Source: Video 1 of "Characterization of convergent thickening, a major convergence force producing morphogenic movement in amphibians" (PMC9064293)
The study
The authors use whole Xenopus laevis embryos, tissue explants and mechanical measurements to study the tissue movements and forces acting around the blastopore, the opening through which presumptive internal tissues move inside. The ring of tissue around the vegetal endoderm is called the involuting marginal zone (IMZ).

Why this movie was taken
To compare whole normal embryos with embryos lacking dorsal tissues. Top two embryos: normal. Bottom two: ventralized by UV irradiation of the vegetal side before first cleavage, so that Spemann's organizer is not induced and the dorsal-ventral axis is lost. Greyscale time-lapse of the embryo surface, no fluorescent marker; contrast comes from natural pigment and lighting. The view appears to be of the vegetal side; most of neurulation in the normal embryos is on the side facing away. Stage 10 to 20, 0.25 h to 12.75 h after the onset of gastrulation, 3 min per distinct frame (frames in the file appear to be duplicated). No clock is printed. White scale bar, top right, 1 mm.

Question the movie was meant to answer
How does the embryo surface around the blastopore change over time, where and when, and does this differ between normal and ventralized embryos?

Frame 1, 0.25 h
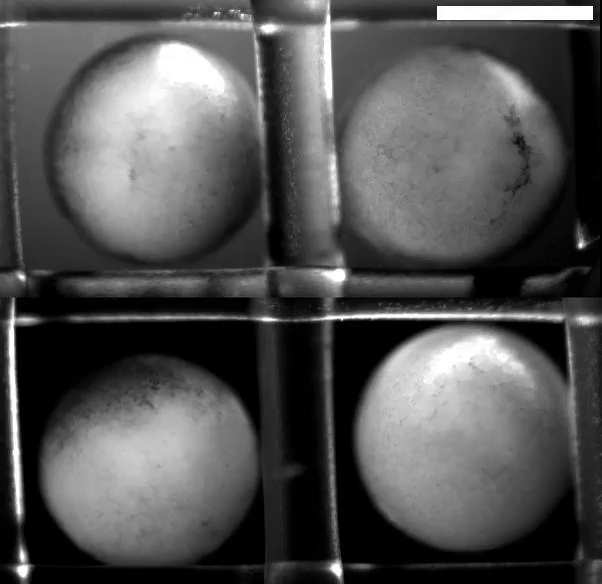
At the onset of gastrulation, these *Xenopus* embryos are still nearly smooth balls, each with large, yolky, pale endodermal cells at the vegetal pole. Around this endoderm lies the IMZ, the presumptive mesoderm and endoderm that must roll inside while the more animal ectoderm spreads to cover the outside. Known work shows that bottle cells begin this on the dorsal side: their apices constrict, concentrating cortical pigment into a dark line, and the blastopore lip then spreads laterally and ventrally into a ring. Organizer-derived tissue later drives convergent extension, narrowing the ring while lengthening the axis. A second process, convergent thickening, narrows the ring without lengthening the axis and does not need dorsal identity. Ventralized embryos therefore test whether the blastopore can close without the organizer and its axial tissues.

One normal embryo already shows an irregular dark arc at one side of the vegetal field, which most likely marks constricting bottle cells at the future dorsal lip. Its normal sibling shows only a short row of pigment flecks, probably the first few apices beginning to constrict, so its lip is just starting. Neither ventralized embryo has a comparable arc; the diffuse dark area at the edge of one is probably ordinary animal or marginal pigment. No blastopore is open, and closure has not begun.

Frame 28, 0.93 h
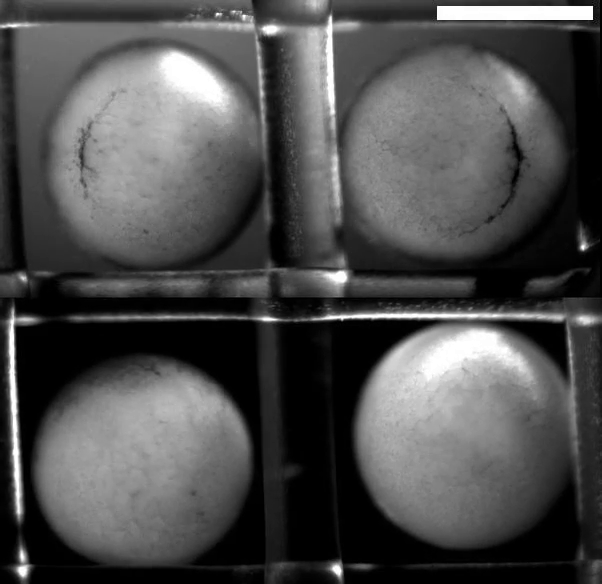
Bottle cell formation is spreading from dorsal to lateral in both normal embryos. In the earlier starter, the ragged arc has tightened into a thin, nearly continuous dark line, with fainter tips extending around both flanks of the endoderm. This fits individual apices constricting and packing together, while marginal cells on either side join in sequence. The sibling follows slightly later: its row of flecks gathers into a branched dark line by about 0.35 h, then extends mainly along one flank. The line's move toward the margin is mostly over by about 0.5 h. It is probably the embryo rolling rather than tissue migrating, because neighbouring surface features shift with it.

Neither ventralized embryo has a comparable line. The pigmented region of one has shifted toward the edge, probably also by rolling. This fits a missing early dorsal program, but does not show that their marginal cells cannot constrict later. The yolky endoderm remains exposed in all four.

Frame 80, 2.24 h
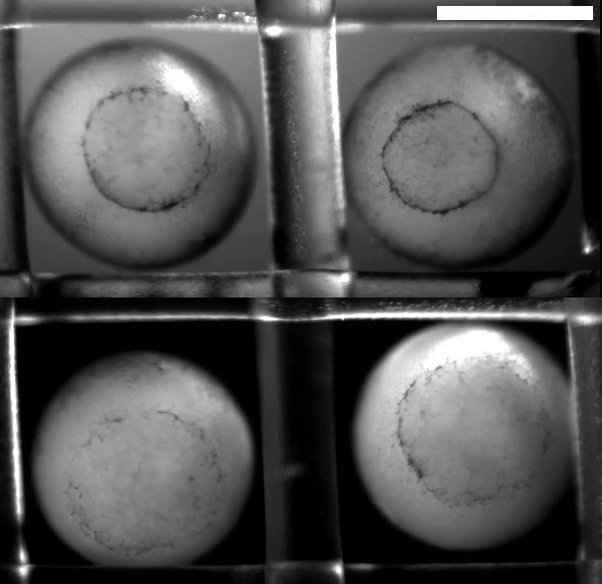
The normal embryos have completed the bottle cell ring and begun closing it, while the ventralized embryos are only now making one. In the normal pair, apical constriction spreads from the dorsal lip through the flanks to the ventral side, enclosing the yolky endoderm by about 1.8 to 2.0 h. The later-starting embryo turns about 60° around its vegetal pole by 1.25 h, then partly back by 1.6 h. Its dark line is carried with it, so this is whole-embryo motion, not a new lip. The earlier starter's ring narrows from roughly 0.9 to 0.7 mm, and its once heavily pigmented dorsal edge becomes thin and smooth. Probably the IMZ there is rolling over the lip and carrying the dorsal bottle cells inside. Convergent thickening is the likelier driver of this narrowing, since other work dates the onset of the intercalation behind convergent extension to about 2 h (PMC5896886).

Ventralized marginal cells darken in patches from about 1.6 h, joining into a broken ring about 0.9 mm wide, not yet clearly shrinking. They therefore can constrict without the organizer, roughly when normal ventral cells do. One starts along one flank, perhaps from residual asymmetry or uneven lighting; the other is patchier all round.

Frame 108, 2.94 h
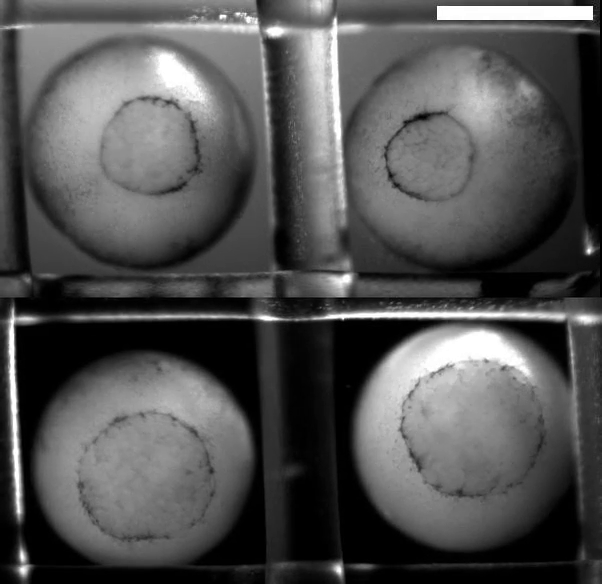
All four embryos are now closing, so narrowing of the ring does not need the organizer, though the normal pair closes roughly twice as fast. The normal rings shrink steadily, from about 0.80 to 0.63 mm and from 0.73 to 0.56 mm. In the more advanced embryo, the smooth dorsal edge advances over the endoderm while the opposite, pigmented edge hardly moves; slight rolling could exaggerate this. The sibling now also has a thin, smooth sector, probably its dorsal lip, where bottle cells have been carried inside as the IMZ involutes.

Ventralized bottle cells join into more continuous rings, which narrow from about 0.95 to 0.85–0.9 mm. No sector becomes smooth or clearly leads, as expected without dorsal identity. Convergent thickening, with circumferential shortening of the IMZ, is the likely driver, but apical constriction itself could account for some of this early shrinkage. Their slower closure may reflect later onset as well as missing convergent extension.

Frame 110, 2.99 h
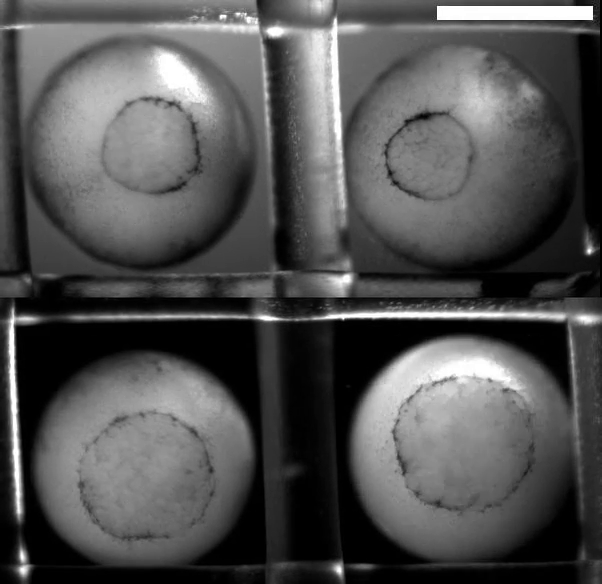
Closure continues slowly in all four embryos, and three minutes is too short for a new phase to appear. The largest change, in one ventralized embryo, is not morphogenesis. The whole embryo slips about 0.1 mm within its well, and its outline and blastopore ring move together, with perhaps a slight roll. The same clusters of constricted, pigmented bottle cells keep their order around the ring, and its width changes little, at about 0.9 mm. This is probably a passive settling or nudge, so the ring's new position should not be read as one lip advancing or as a dorsal bias emerging.

In the more advanced normal embryo, the smooth, probably dorsal lip moves perhaps 15 µm further over the endoderm while the pigmented edge opposite stays nearly still. That is barely measurable but fits the continuing asymmetric involution described earlier. The sibling and the other ventralized embryo show no clear change.

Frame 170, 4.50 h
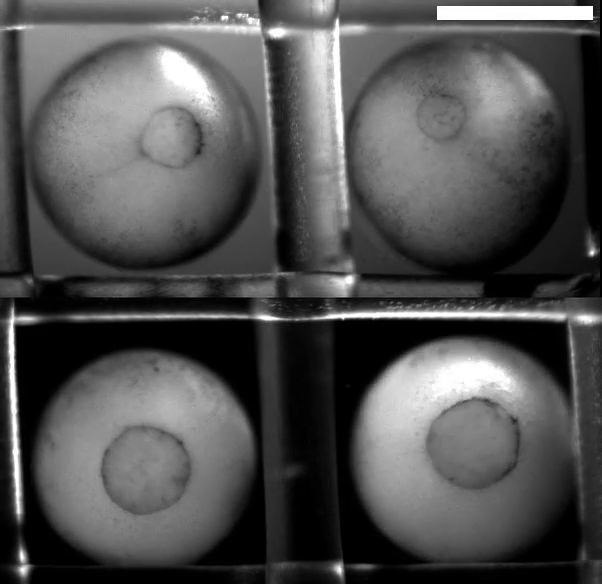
Ventralized embryos have caught up in closing speed, so their lag now looks more like a delayed start than weak closure. All four rings narrow by about 0.22–0.31 mm: the normal pair, fairly steadily, to about 0.38 and 0.30 mm; the ventralized pair, fastest after about 4 h, to about 0.54 and 0.56 mm. The earlier twofold difference therefore described early closure only.

One ventralized embryo closes almost evenly, its ragged bottle cell clusters giving way to a mostly thin margin by about 4.5 h. In the other, the flank where bottle cells formed first becomes smooth by about 4.0 h while the opposite flank stays pigmented, so internalization follows the order of constriction and a slight asymmetry remains. The IMZ is probably now rolling inward, carrying bottle cells with it, while convergent thickening shortens its circumference.

In the later-starting normal embryo, the smooth lip advances about 0.25 mm while the pigmented side stays put. A faint line leading outward from that lip, clear by 4.0 h, is probably the dorsal midline, consistent with axial convergent extension; neither ventralized embryo shows one. The earlier starter stays ahead: it loses most of its dark line by 3.75 h, probably as ventral bottle cells go inside, and also rolls.

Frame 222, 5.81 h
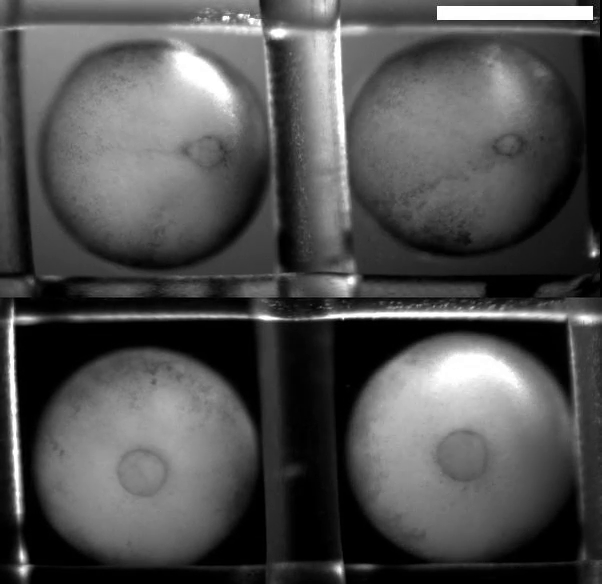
Both groups now close by a similar fraction, each ring losing roughly 40–45% of its width, so the ventralized IMZ is contracting effectively without the organizer. The ventralized rings narrow faster in absolute terms, from about 0.55 to 0.3 mm, but start larger. They stay round around the remaining endoderm, as expected if circumferential shortening, probably convergent thickening, acts similarly all around. The last pigmented bottle cells along one ventralized flank disappear by about 4.9–5.0 h, probably inside. That embryo then rolls and turns by roughly 90° around its blastopore, carrying specks beside the ring and a distant pigment patch with it.

Normal blastopores become small ovals, about 0.2–0.3 mm long. The later-starting embryo loses its dark ventral edge by about 4.7 h, consistent with ventral bottle cells internalizing, and its blastopore becomes pointed where the dorsal midline meets it. The earlier starter also shows a faint, probably midline, line, fitting convergent extension. Its line and blastopore swing round together after 5.4 h, so that displacement is whole-embryo rotation. Embryos of both groups turn within the same hour, with or without an axis; shifting internal cavities could unbalance them, but the cavities are not visible.

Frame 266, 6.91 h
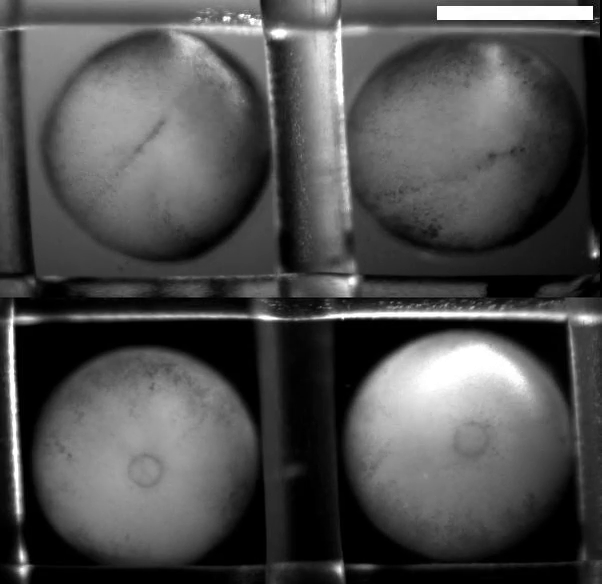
The normal embryos are finishing blastopore closure by pinching the ring into a slit along the dorsal midline, while the ventralized rings stay round and open. The embryo that started first also closes first: its small oval collapses between about 6.0 and 6.2 h. In the later-starting embryo, the blastopore narrows into a teardrop, then becomes a slit by 6.9 h, so the lead seen at the first dorsal lip is kept through closure. Each slit lies in line with a darkening midline, consistent with convergent extension drawing the lateral lips together and lengthening the posterior axis; internal cell rearrangements are not visible. The later-closing embryo's slit and midline turn together by roughly 40°, mostly after 6.5 h, probably because the embryo rotates.

Both ventralized rings narrow from about 0.3 to 0.2 mm, more slowly than before, and keep yolky endoderm exposed. Convergent thickening probably still shortens them evenly, but without dorsal tissues there is no visible midline and no preferred direction of collapse.

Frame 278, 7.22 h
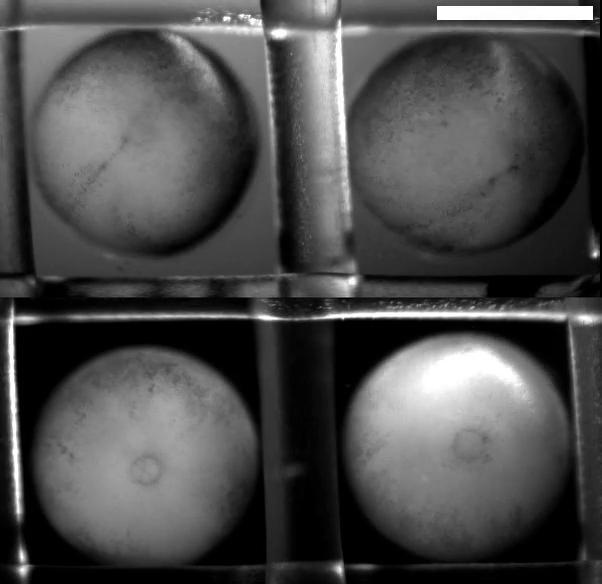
The normal embryos have moved from closing the blastopore to drawing tissue together along the midline. In the later-closing one, the dark slit, about 0.3 mm long at 6.91 h, loses its open, thick look by about 7.0–7.1 h. It leaves a thin seam running from a dark spot into a line of scattered pigmented cells. The lateral lips have probably met, with the spot perhaps marking what remains of the blastopore, though a tiny opening would not be resolved. The pigmented cells lining up along the seam fit ongoing convergence of the overlying ectoderm, and probably of the axial tissue beneath. The large displacements are whole-embryo motion: this embryo slips and rolls early, while its sibling turns by roughly 20° and rolls, carrying a pigment patch out of view.

The ventralized blastopores stay round and open at about 0.20–0.22 mm, with little or no measurable narrowing. Pigment specks gather on one flank of one ring, but no midline appears, so this is not evidence of dorsal identity.

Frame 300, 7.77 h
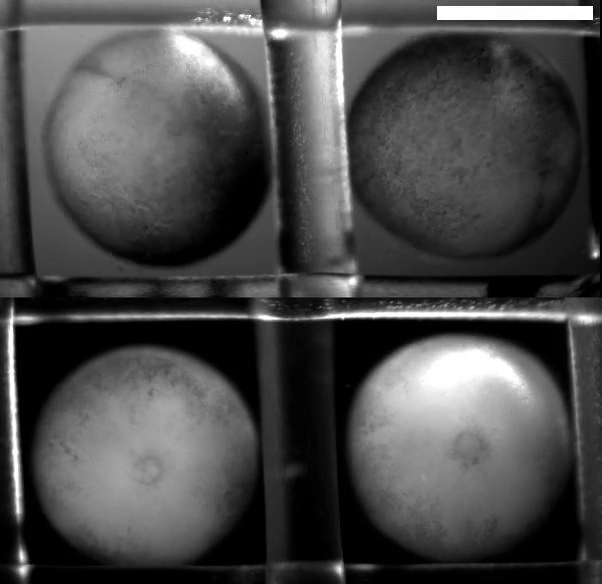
The normal embryos are turning their dorsal sides out of view as neurulation approaches. In the later-closing one, the closed-blastopore spot and its pigmented seam shift slowly until about 7.6 h, then swing to the edge by 7.77 h while keeping their connection, so the whole embryo is rolling. The sibling's seam likewise moves to its flank by about 7.5 h, and more pigmented ectoderm comes into view. An expanding archenteron displacing the blastocoel, known to shift balance in *Xenopus*, is a likely cause, but neither cavity is visible.

As the seam nears the edge, it ends in a dark wedge that may be a shallow groove along the posterior dorsal midline, though oblique viewing and shading could exaggerate it. Raised neural folds are not evident.

The ventralized blastopores remain round and open, narrowing only slightly, to roughly 0.17 and 0.20 mm. Closure has nearly stalled, and no midline forms. Pigment now collects more evenly around one ring, further weakening any hint of a favoured side.

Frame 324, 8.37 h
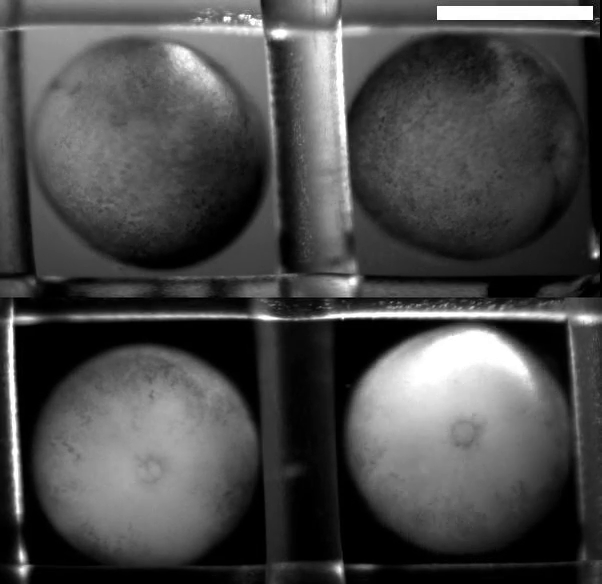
Ventralized embryos still draw their rings inward, but so slowly that closure is nearing a balance between pull and resistance. The rings narrow from about 0.17 to 0.16 mm and from 0.20 to 0.18 mm, barely above measurement error. In the larger one, pigmented cells clustered along one side dwindle and the margin becomes cleaner, probably as they join the lip or pass inside; it stays round. In the smaller, a dark notch deepens from one side and splits the exposed endoderm into two pale lobes. This could be a pigmented lip cell pushing in or a cleft between yolky cells; it is not a midline slit. From about 8.2 h the larger-ringed embryo also shifts roughly 0.1 mm and its profile becomes peaked. Rolling may bring an internal bulge into profile, or the wall may be deforming; glare could exaggerate the peak, so this is not evidence of axis elongation.

The later-closing normal embryo rolls its dorsal wedge first one way along the edge, then back, where it ends as a small notch in profile. This supports a shallow posterior groove. Its sibling's seam creeps further around the flank and looks like a crease, probably also a groove. Neural folds remain unresolved.

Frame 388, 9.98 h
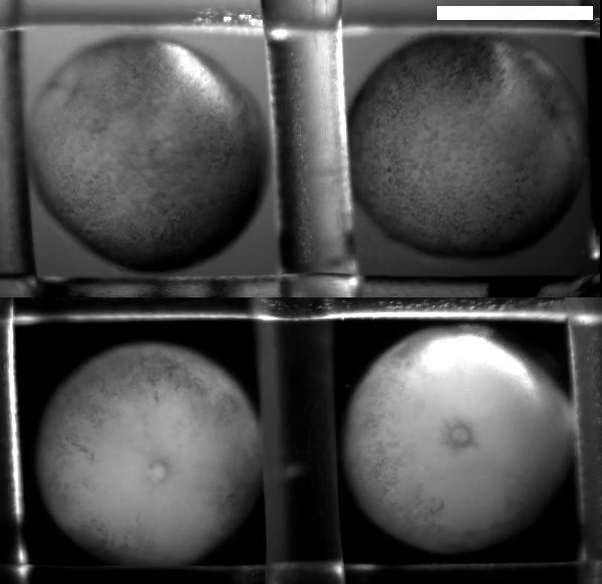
Ventralized embryos have almost stopped closing their blastopores. The rings narrow only from about 0.16 to 0.14 mm and from 0.18 to 0.16 mm. In the smaller, the two pale lobes of yolky endoderm merge into one round plug by 9.98 h. Around the larger, pigment keeps a spiky, radial pattern, suggesting that surface cells are drawn toward the lip from all sides. Convergent thickening is probably being balanced by tissue resistance. Explants from ventralized embryos also converge to an equilibrium, with tension reaching a plateau (PMC5896886), so loss of pulling force need not explain the slowdown.

That same embryo rocks one way until about 8.9 h, then turns about 95° back around its blastopore, some three-quarters of it after 9.4 h. Its bulge travels with the pigment patches, so it is a real feature of the embryo; glare is now a weaker explanation. Uneven internal tissue or a cavity may be pushing out the wall.

In the normal embryos, the posterior notch deepens between two low swellings, and the sibling's crease shifts along its flank. This fits early neural folding, but the folds themselves remain largely out of view.

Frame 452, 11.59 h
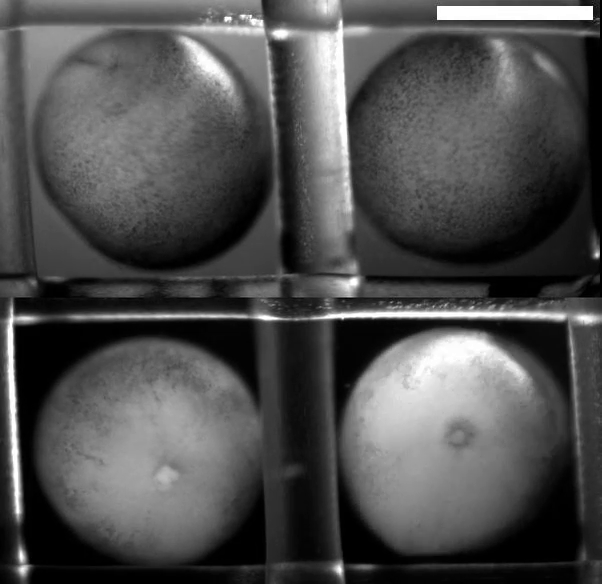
Ventralized blastopores have nearly stopped closing, though pull may be matched by resistance rather than spent. One ring keeps its outer width of about 0.16 mm, its pigment still gathered symmetrically. In the other, the pale endoderm changes from a round plug to a brighter, angular cluster from about 10.5 to 10.8 h and spreads slightly. Exposed yolky cells are probably bulging or loosening rather than being enclosed. Lack of a dorsal axis may contribute, but another ventralized embryo filmed for the same study closes much further, so a persistent plug is not inevitable.

The first of these embryos turns about 110° more around its blastopore, carrying its pigment patch and bulge together, so this is whole-embryo rotation. It turns slowly while the bulge presses against the well wall, then faster after about 10.8 h as the bulge slips free; contact therefore helps to pace the motion. Newly active epidermal cilia could drive it, but cilia are unresolved, and passive shifting of internal weight remains possible.

In one normal embryo, the posterior notch sharpens into a thin crease and turns slightly into view, probably as posterior neural folds come together; fusion is not visible. The sibling's crease fades from its flank, probably by slight rolling.

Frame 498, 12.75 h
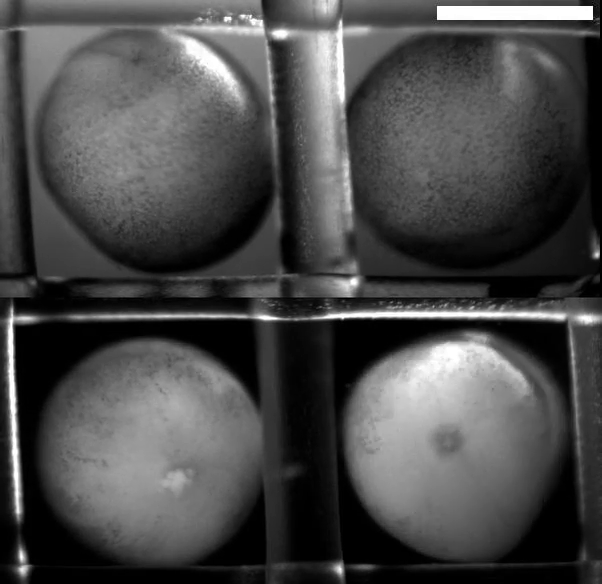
One ventralized embryo now spins about its blastopore, which makes ciliary propulsion a stronger explanation than shifting internal weight. It makes nearly a full turn, roughly 310°, always in one direction, speeding from about 200° per hour to some 350° per hour after about 12.2 h; a weight imbalance should instead let it settle. Its bulge and pigment patch circle together. Epidermal cells probably supply the cilia, though these are unresolved. Flow in the well or release of the bulge from its walls could also contribute. A translucent rim circling behind the bulge may be thin ectoderm over fluid or out-of-focus animal tissue.

That embryo's pigmented ring keeps its outer width. Its pale centre fades, from slight final constriction or a focus change. In the other, the plug spreads into a lobed cluster, about 0.16 to 0.2 mm across, supporting loosening or extrusion of yolky cells.

In one normal embryo, the posterior crease softens and shifts edgeward beside a persistent dark spot, perhaps the closed blastopore. Fold fusion or slight rolling could explain this; its sibling barely changes.

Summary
Gastrulating *Xenopus* embryos close the blastopore by shortening the IMZ around the yolky endoderm as marginal tissue rolls inside. These processes are inferred from the surface, since internal cells are not visible. In normal embryos, bottle cells constrict first dorsally (0.25–0.9 h) and complete a ring by about 2 h. The ring closes asymmetrically, its smooth, probably dorsal lip leading, then collapses into midline slits or seams at about 6–7 h; the embryo that starts first also closes first. This fits convergent extension adding axial narrowing to convergent thickening. The embryos then roll, and posterior creases suggest neurulation, mostly out of view.

Ventralized marginal cells constrict from about 1.6 h, in patches. Their rings narrow from about 0.9 mm to 0.2 mm by 6.9 h, almost concentrically, although in one embryo the flank that constricted first also becomes smooth first. Convergent thickening is the probable driver. Closure then slows and nearly stalls by 8–10 h. Later, one embryo's yolk plug spreads while the other embryo turns, then spins, about its blastopore.

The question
The movie answers this clearly for surface closure and only partly for mechanism. At 0.25 h, only normal embryos show early lip formation. By 2.94 h, all four have rings: normal ones are smaller (0.56–0.63 mm) with smooth and pigmented sectors, ventralized ones larger (0.85–0.9 mm) and without a clear leading sector. By 6.91 h, normal blastopores have become a slit or seam along the midline, while ventralized ones stay round and about 0.2 mm wide. At 8.37 and 12.75 h they remain without a midline slit. Most closure therefore does not need dorsal tissues, but timely onset, strong asymmetry and midline collapse appear to. Two embryos per group, and no view of internal cells or forces, limit the conclusion.

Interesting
1. Ventralized bottle cells appear roughly when normal ventral ones do, and closure later catches up. Marginal cells may share a default ventral timer. Moderately sure. Test: time myosin activation and *wnt8* or *brachyury* expression across UV doses, and ask whether organizer grafts restore early onset.

2. Closure stalls at about 0.15 mm, and one plug then becomes a bright, lobed cluster (10.5–12.75 h). Ventralized explants reach an equilibrium with tension at a plateau (PMC5896886), so pull may be balanced by resistance rather than spent; damage is an alternative for the plug. The stall is fairly certain here, but another ventralized embryo in the study closes further. Test: laser-cut the lip during the stall and measure recoil, stain for cell death, and section the plug.

3. One ventralized embryo spins about 310° in one direction between 11.59 and 12.75 h, speeding up. Epidermal cilia, polarized without an organizer-derived axis, could drive this. However, embryos of both groups also turned at about 5–6 h, so turning alone does not prove ciliary drive, and the bulge pressing on the well affects the pace. Moderately unsure. Test: track surface beads, image acetylated tubulin, and block ciliogenesis with a *foxj1* or *mcidas* knockdown.

